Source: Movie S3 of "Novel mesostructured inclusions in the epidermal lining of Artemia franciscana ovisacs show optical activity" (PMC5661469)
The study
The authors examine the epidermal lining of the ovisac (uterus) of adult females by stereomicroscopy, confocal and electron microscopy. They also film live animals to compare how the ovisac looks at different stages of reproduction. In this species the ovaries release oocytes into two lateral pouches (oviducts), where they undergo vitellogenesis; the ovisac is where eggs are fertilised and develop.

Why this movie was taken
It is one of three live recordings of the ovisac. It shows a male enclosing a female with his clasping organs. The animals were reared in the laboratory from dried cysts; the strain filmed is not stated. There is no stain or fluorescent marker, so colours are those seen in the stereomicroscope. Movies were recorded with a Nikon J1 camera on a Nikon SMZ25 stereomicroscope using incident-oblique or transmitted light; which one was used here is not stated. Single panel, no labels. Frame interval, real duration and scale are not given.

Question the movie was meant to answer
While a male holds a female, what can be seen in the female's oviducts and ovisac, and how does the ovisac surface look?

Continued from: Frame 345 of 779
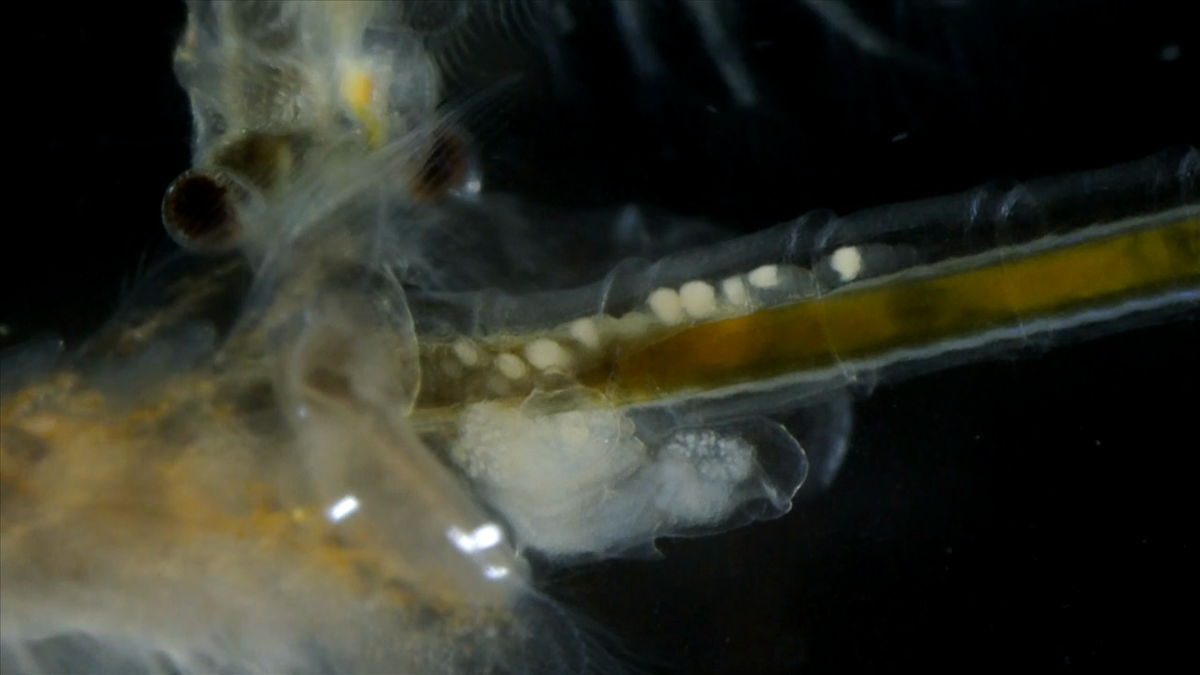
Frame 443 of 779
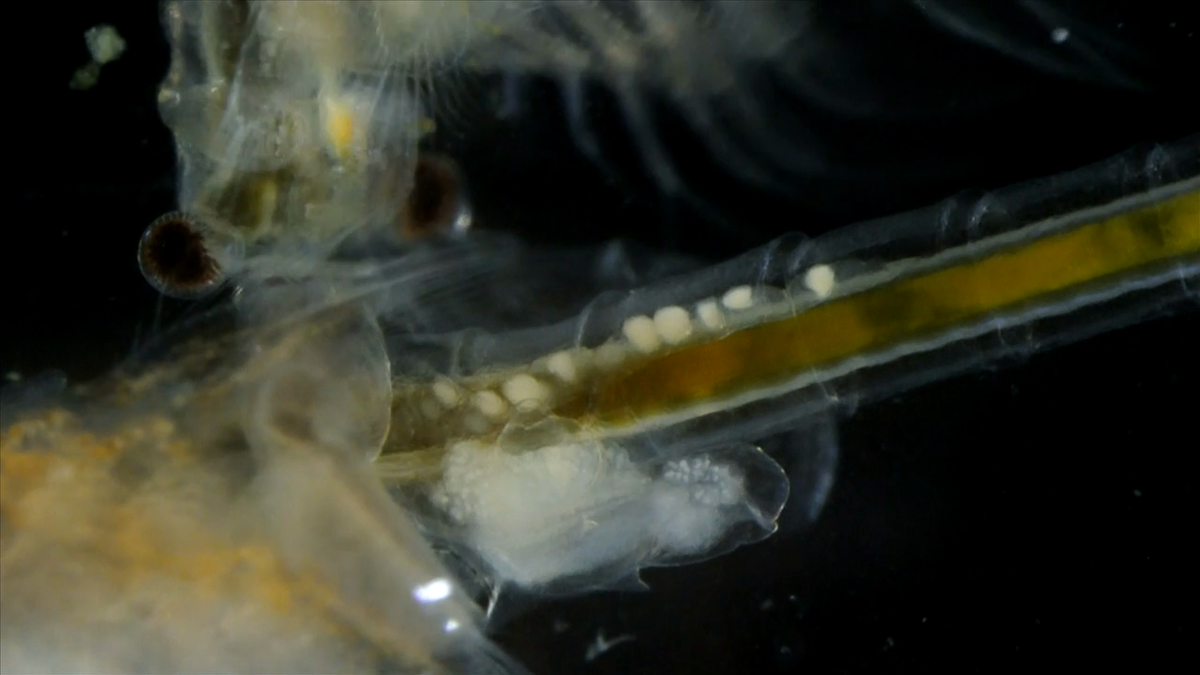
The ovisac goes through one more full cycle and starts the next contraction, in the same order as before. The rear gland cluster starts as a rounded clump, spreads toward the tip, then gathers into a tight rosette as oblique streaks sharpen and lobules bulge from the back of the front mass. It next shifts forward while still compact, spreads again and ends gathering into another rosette with the same streaks. The two contractions begin about 66 frames apart. The repeat supports forward movement before spreading as a regular phase of recovery, probably because different wall-muscle bands relax at different times.

The male's clasper covers and exposes the spine about seven times over the same interval, both while the rosette is tight and while the cluster is spread. Its strokes therefore do not set the state of the sac, and the sac's own muscles remain the likelier cause.

The clear dome changes shape slightly, as a flexible pouch wall might, but stays empty of yolky oocytes. Those beside the gut keep their order, so repeated contraction still brings no visible ovulation or egg transfer.

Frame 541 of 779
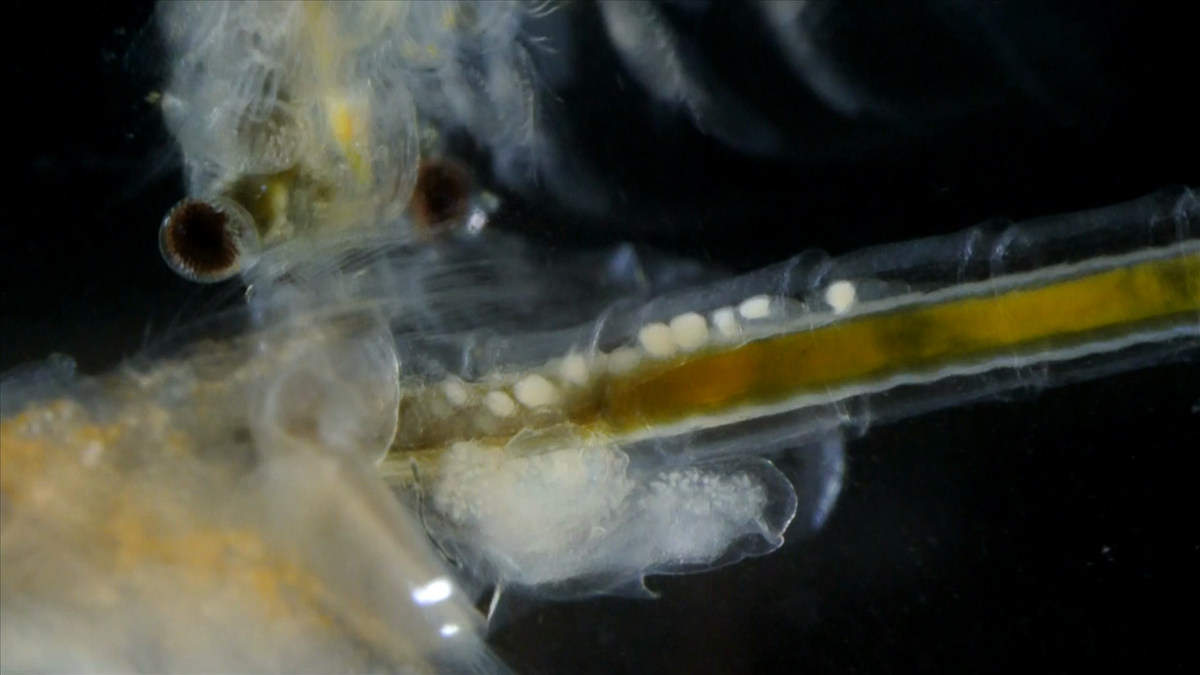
The ovisac finishes the contraction it had begun and completes another, ending relaxed. Its rear gland cluster loosens from the rosette into a spread patch, rounds up, then pulls into a second rosette in the later half of the interval, about 66 frames after the first. It eases forward, then fans into a broad grainy band toward the tip. The front mass now has a rounded rear edge, with clearer tissue between it and the band.

The male's clasp holds while his trunk limbs sweep back and forth over the female's back about once every 11 frames, probably driving swimming and respiratory currents. The clasper covers and exposes the spine more slowly, about once every 13 to 14 frames, in step with the bristles of the female's own limbs beside it. Her limb beat, rather than his, therefore probably rocks the clasper, and both are far faster than the sac's cycle.

The female's abdomen swings slightly away from her back. The clear dome's margin can again be followed around the rear of the front mass, as expected of a pouch lying over the sac, but no yolky oocyte enters it. The row along the gut is unchanged.

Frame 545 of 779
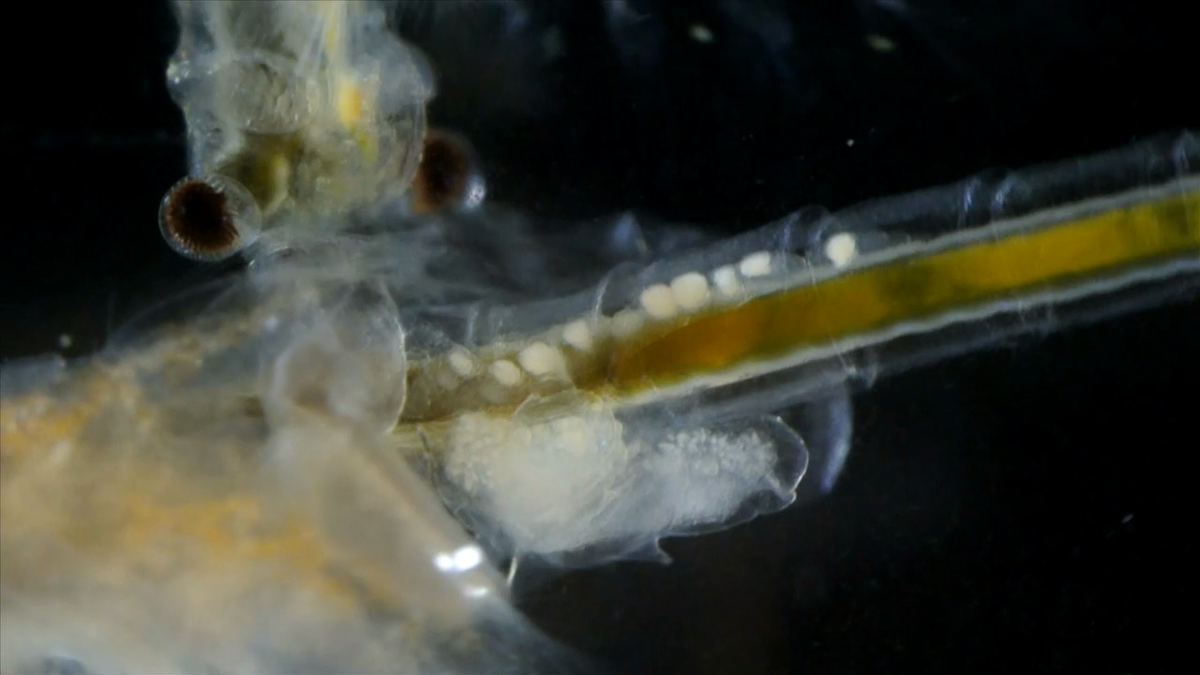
The ovisac stays relaxed while both animals' limbs beat and the whole pair slides across the field. The male's feathery limbs, at first crowded around his head and over the female's back, sweep out of view and leave his head clear. His eyes, the clasped trunk and the sac all shift the same way, and particles in the water drift with them, so the dish or the water is probably moving rather than a limb stroke rocking the pair. The female's abdomen also turns about 4 degrees toward her back and the sac turns with it, which is a true bend, probably by trunk muscles.

Inside the sac, the rear gland tissue remains a broad, grainy band and the front mass keeps its rounded rear edge, with the same clearer tissue between them. Tilting the sac this much does not bunch its tissue.

The clasp holds and the spine beside the clasper stays exposed. The yolky oocytes keep their order, and none enters the clear dome.

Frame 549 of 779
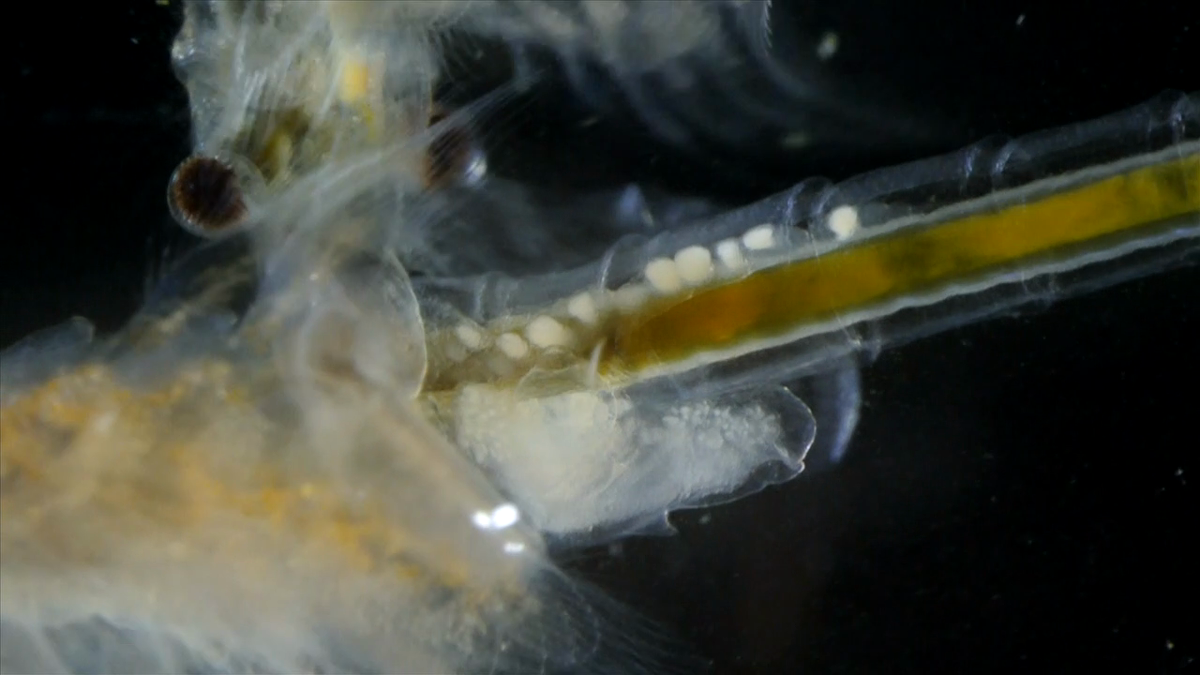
The female's limbs swing through another stroke and carry the male's clasper with them, while the ovisac stays relaxed. Long bristles, probably on her own trunk limbs, fan out behind the clasper as its arm slides rearward over the front of the sac and covers the spine. This agrees with her limb beat driving the clasper's rhythm. The male's feathery limbs also sweep back over his head, but they beat faster, so the two strokes coincide only for now. The pair and the surrounding particles keep sliding together across the field, which says nothing about either stroke.

The rear gland tissue remains a broad, grainy band and the front mass keeps its outline, so even clasper movement against the sac does not bunch them. This further supports wall muscle as the source of the rosettes.

A slender, curved projection crosses the lower gut margin beside the clear dome. A similar one crossed the same place about 11 frames before, the male's own beat, so it is probably the tip or a bristle of one of his limbs. No oocyte changes order or enters the dome.

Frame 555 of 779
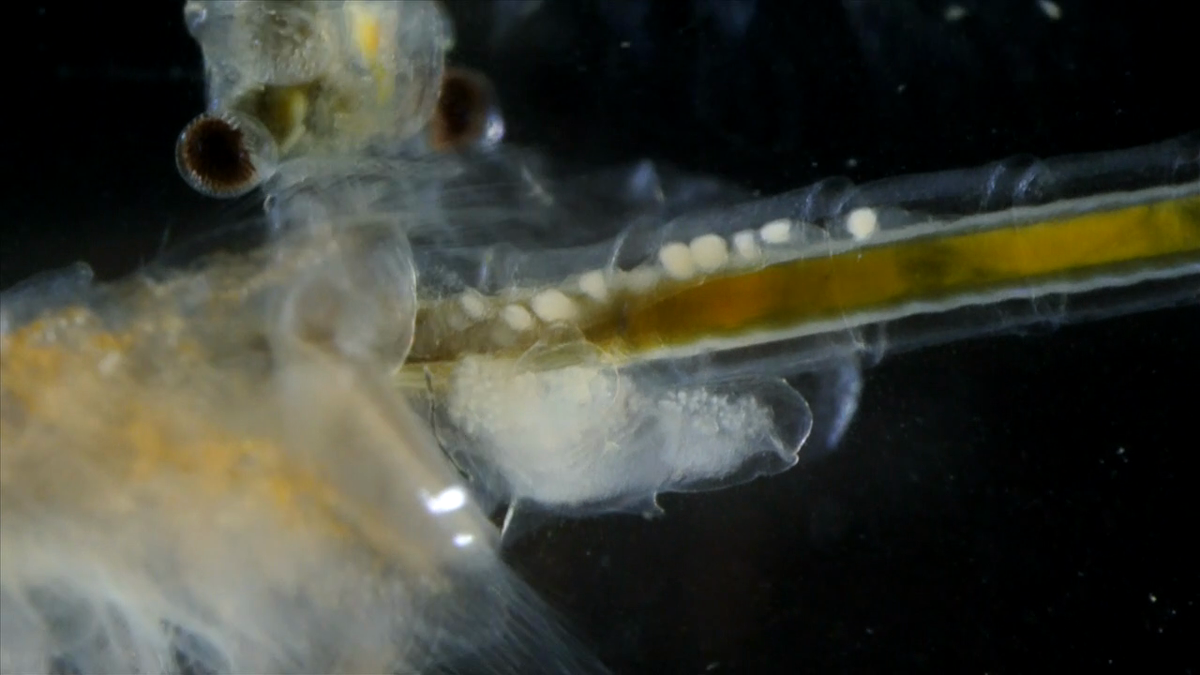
The female's limb stroke reverses, and the male's clasper now swings forward off the sac without releasing her. The clasper arm slides steadily forward and uncovers the spine and the front edge of the sac, as on each earlier return stroke. The male's feathery limbs happen to clear his head over the same frames.

The female's abdomen turns about 5 degrees away from her back, and the sac turns with it by nearly the same amount. The two therefore swing as one unit behind the clasp, probably by ventral trunk muscles, while the pair and the particles around it continue to slide across the field.

The rear gland tissue is still a grainy band, perhaps slightly shorter and more lobed, but no rosette forms. The slender projection at the gut margin moves up across the female's back and out of sight, which fits a sweeping limb bristle and not part of the pouch. The clear dome is easier to see yet contains no yolky oocyte, and the row along the gut keeps its order.

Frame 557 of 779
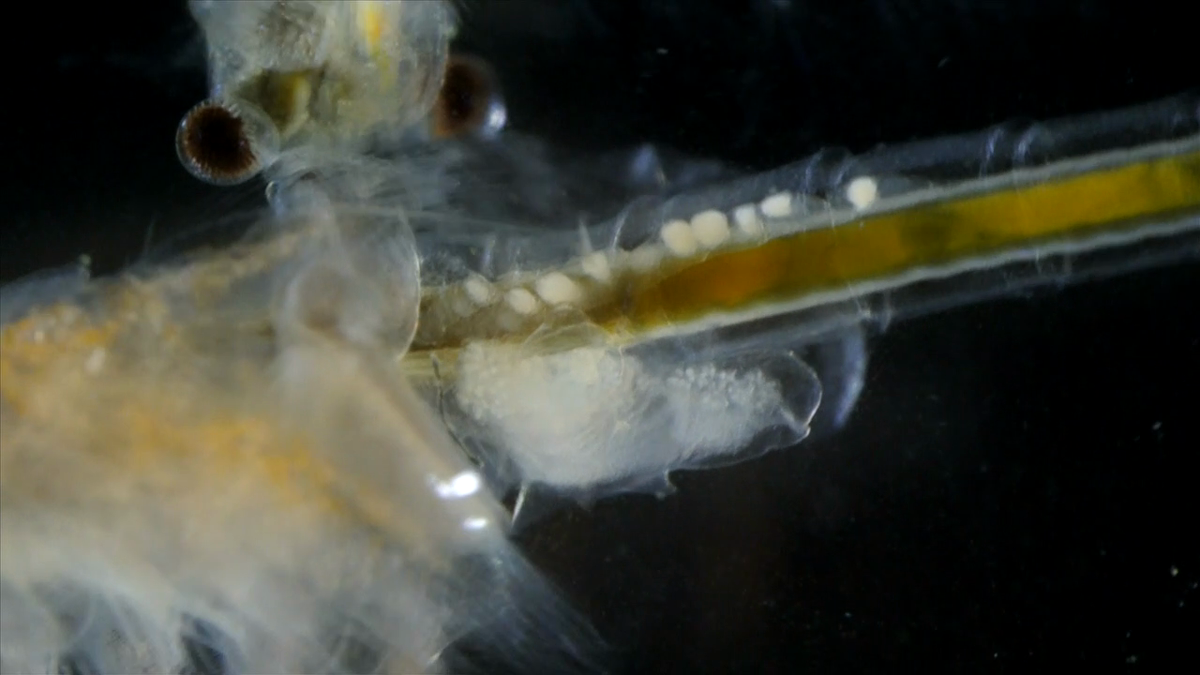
The female's free abdomen now swings back toward her dorsal side, probably by dorsal trunk muscles or as a rebound from its opposite swing just before. The oocytes shift progressively farther toward the rear of the row, and the abdomen behind them moves farther still, beyond the slide that carries the whole pair. The abdomen is therefore turning about 3 degrees as a nearly straight unit from just behind the clasp.

The ovisac swings with the abdomen, yet its rear gland tissue stays a broad, grainy band and the front mass keeps its rounded rear edge. Tilting the sac this way does not gather a rosette, which again favours wall muscle as the cause.

The lower gut wall remains finely rippled and the dark food patch holds its place, so no transport is visible. The clasp is unchanged, the spine stays exposed, and no oocyte enters the clear dome.

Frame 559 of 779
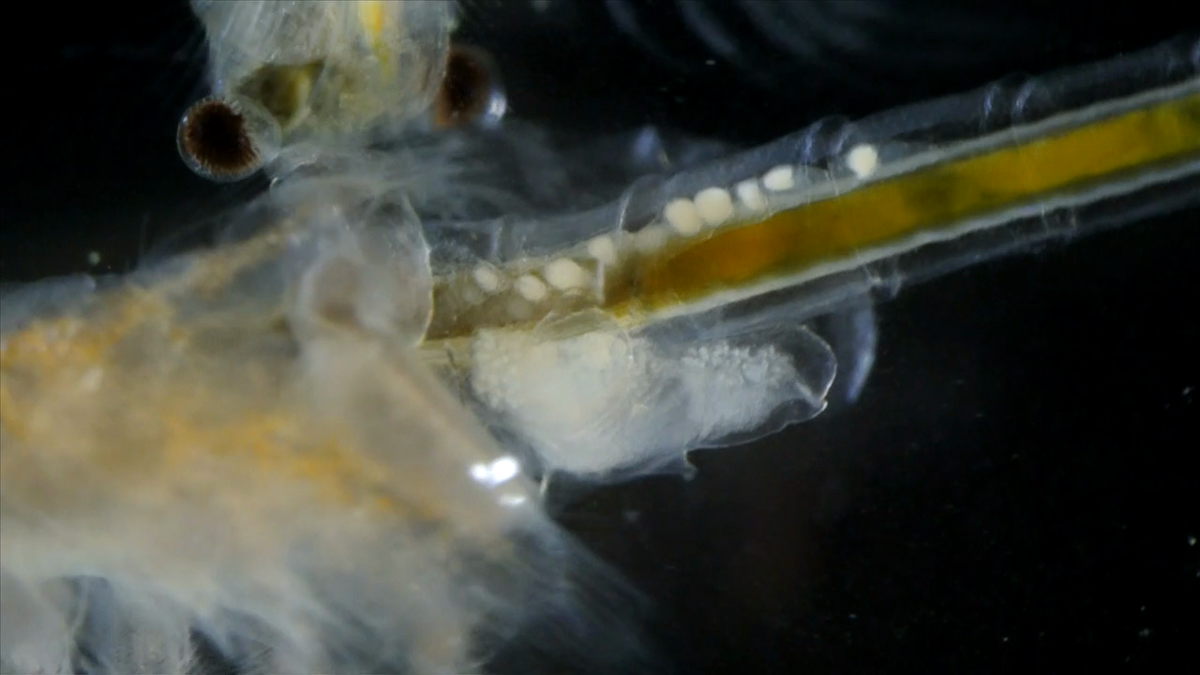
The female's next limb stroke begins as her abdomen keeps swinging dorsally. The bristles behind the clasper fan out, and the clasper arm slides rearward and covers most of the spine, again in step with her beat. The male's feathery limbs come into view beyond his head on their own faster cycle. The front oocytes rise a little, the rearmost more and the abdomen behind it most, as expected of a nearly straight unit turning near the clasp. Dorsal trunk muscles or a passive push from the stroke could both drive this.

The ovisac turns with the abdomen. Its rear gland tissue stays a broad, grainy band even as the clasper slides over the front, so neither motion gathers a rosette. The lower gut wall remains rippled, but the dark food patch keeps its place beside the rearmost oocyte. The slender projection crosses the gut once more, as a passing limb bristle would. The oocytes hold their order, and the clear dome stays free of yolky oocytes.

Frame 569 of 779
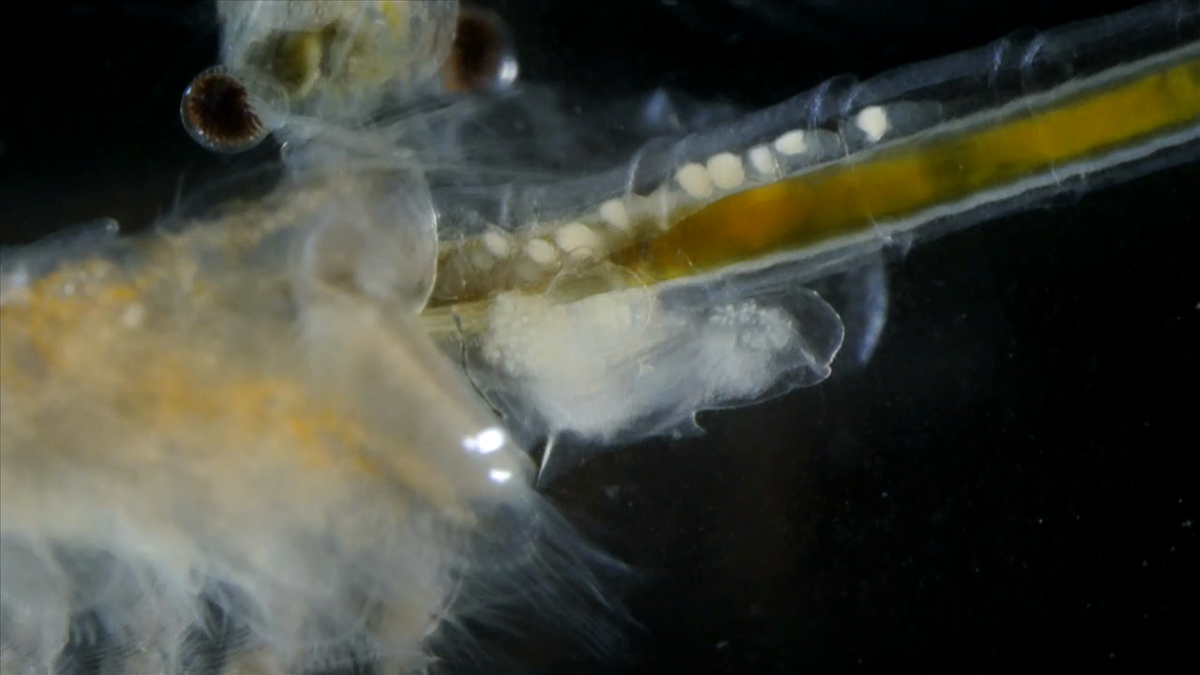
The ovisac begins a new contraction after its long relaxation. Its rear gland tissue stays a grainy band for most of the interval, then quickly bunches into a shorter, lobed clump as its front edge pulls back toward the tip. At the same time, pale oblique streaks sharpen across the middle and tissue at the back of the front mass is drawn out after it, as in earlier contractions, probably by shortening wall muscle.

The male's clasper first covers the spine fully, then slides forward and exposes it. The bunching comes late in that return stroke, so a mechanical nudge is possible, but a similar stroke shortly before produced no rosette, and the clasper makes four or five strokes for each contraction of the sac.

The abdomen's angle now stays nearly steady, so its separate swing has stopped, while the pair keeps sliding across the field with the particles around it. The clear dome bulges farther up over the lower gut margin, as a flexible pouch wall might when the sac contracts. It overlaps the front oocytes more closely, but none enters it and the row keeps its order.

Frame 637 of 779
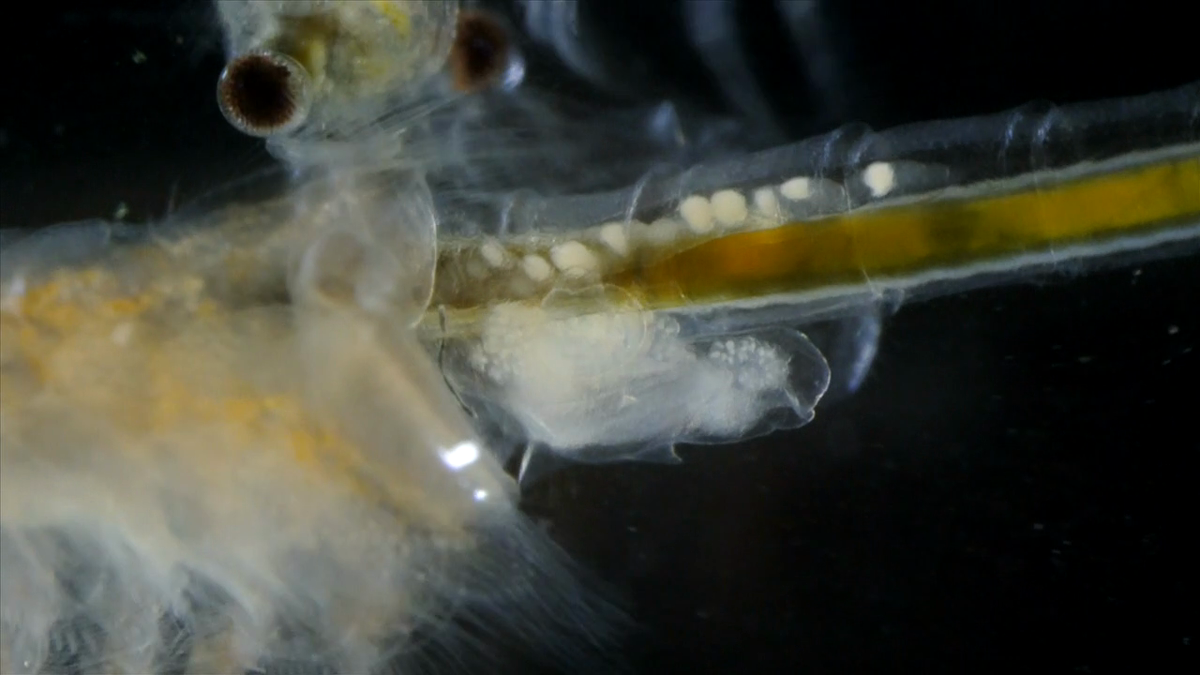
The ovisac completes the contraction it had begun, recovers, and ends gathering again. The rear gland cluster stays bunched with clear oblique streaks at first, then loosens into a broad, grainy patch that holds through the middle of the interval. It rounds up and ends as a shorter, lobed clump near the tip, with streaked tissue between it and the front mass, about 66 frames after the previous gathering. The male's clasper covers and exposes the spine about five times meanwhile, whether the cluster is bunched or spread, so the clasper still does not dictate the sac's shape.

Late on, the female's abdomen swings about 9 degrees away from her back, probably by ventral trunk muscles, and the sac swings with it by nearly as much. The lower gut wall is rippled, yet the dark food patch keeps its distance from the rearmost oocyte, so no transport shows.

The clear dome settles lower against the gut margin, supporting a flexible pouch wall. The yolky oocytes keep their order and none enters it.

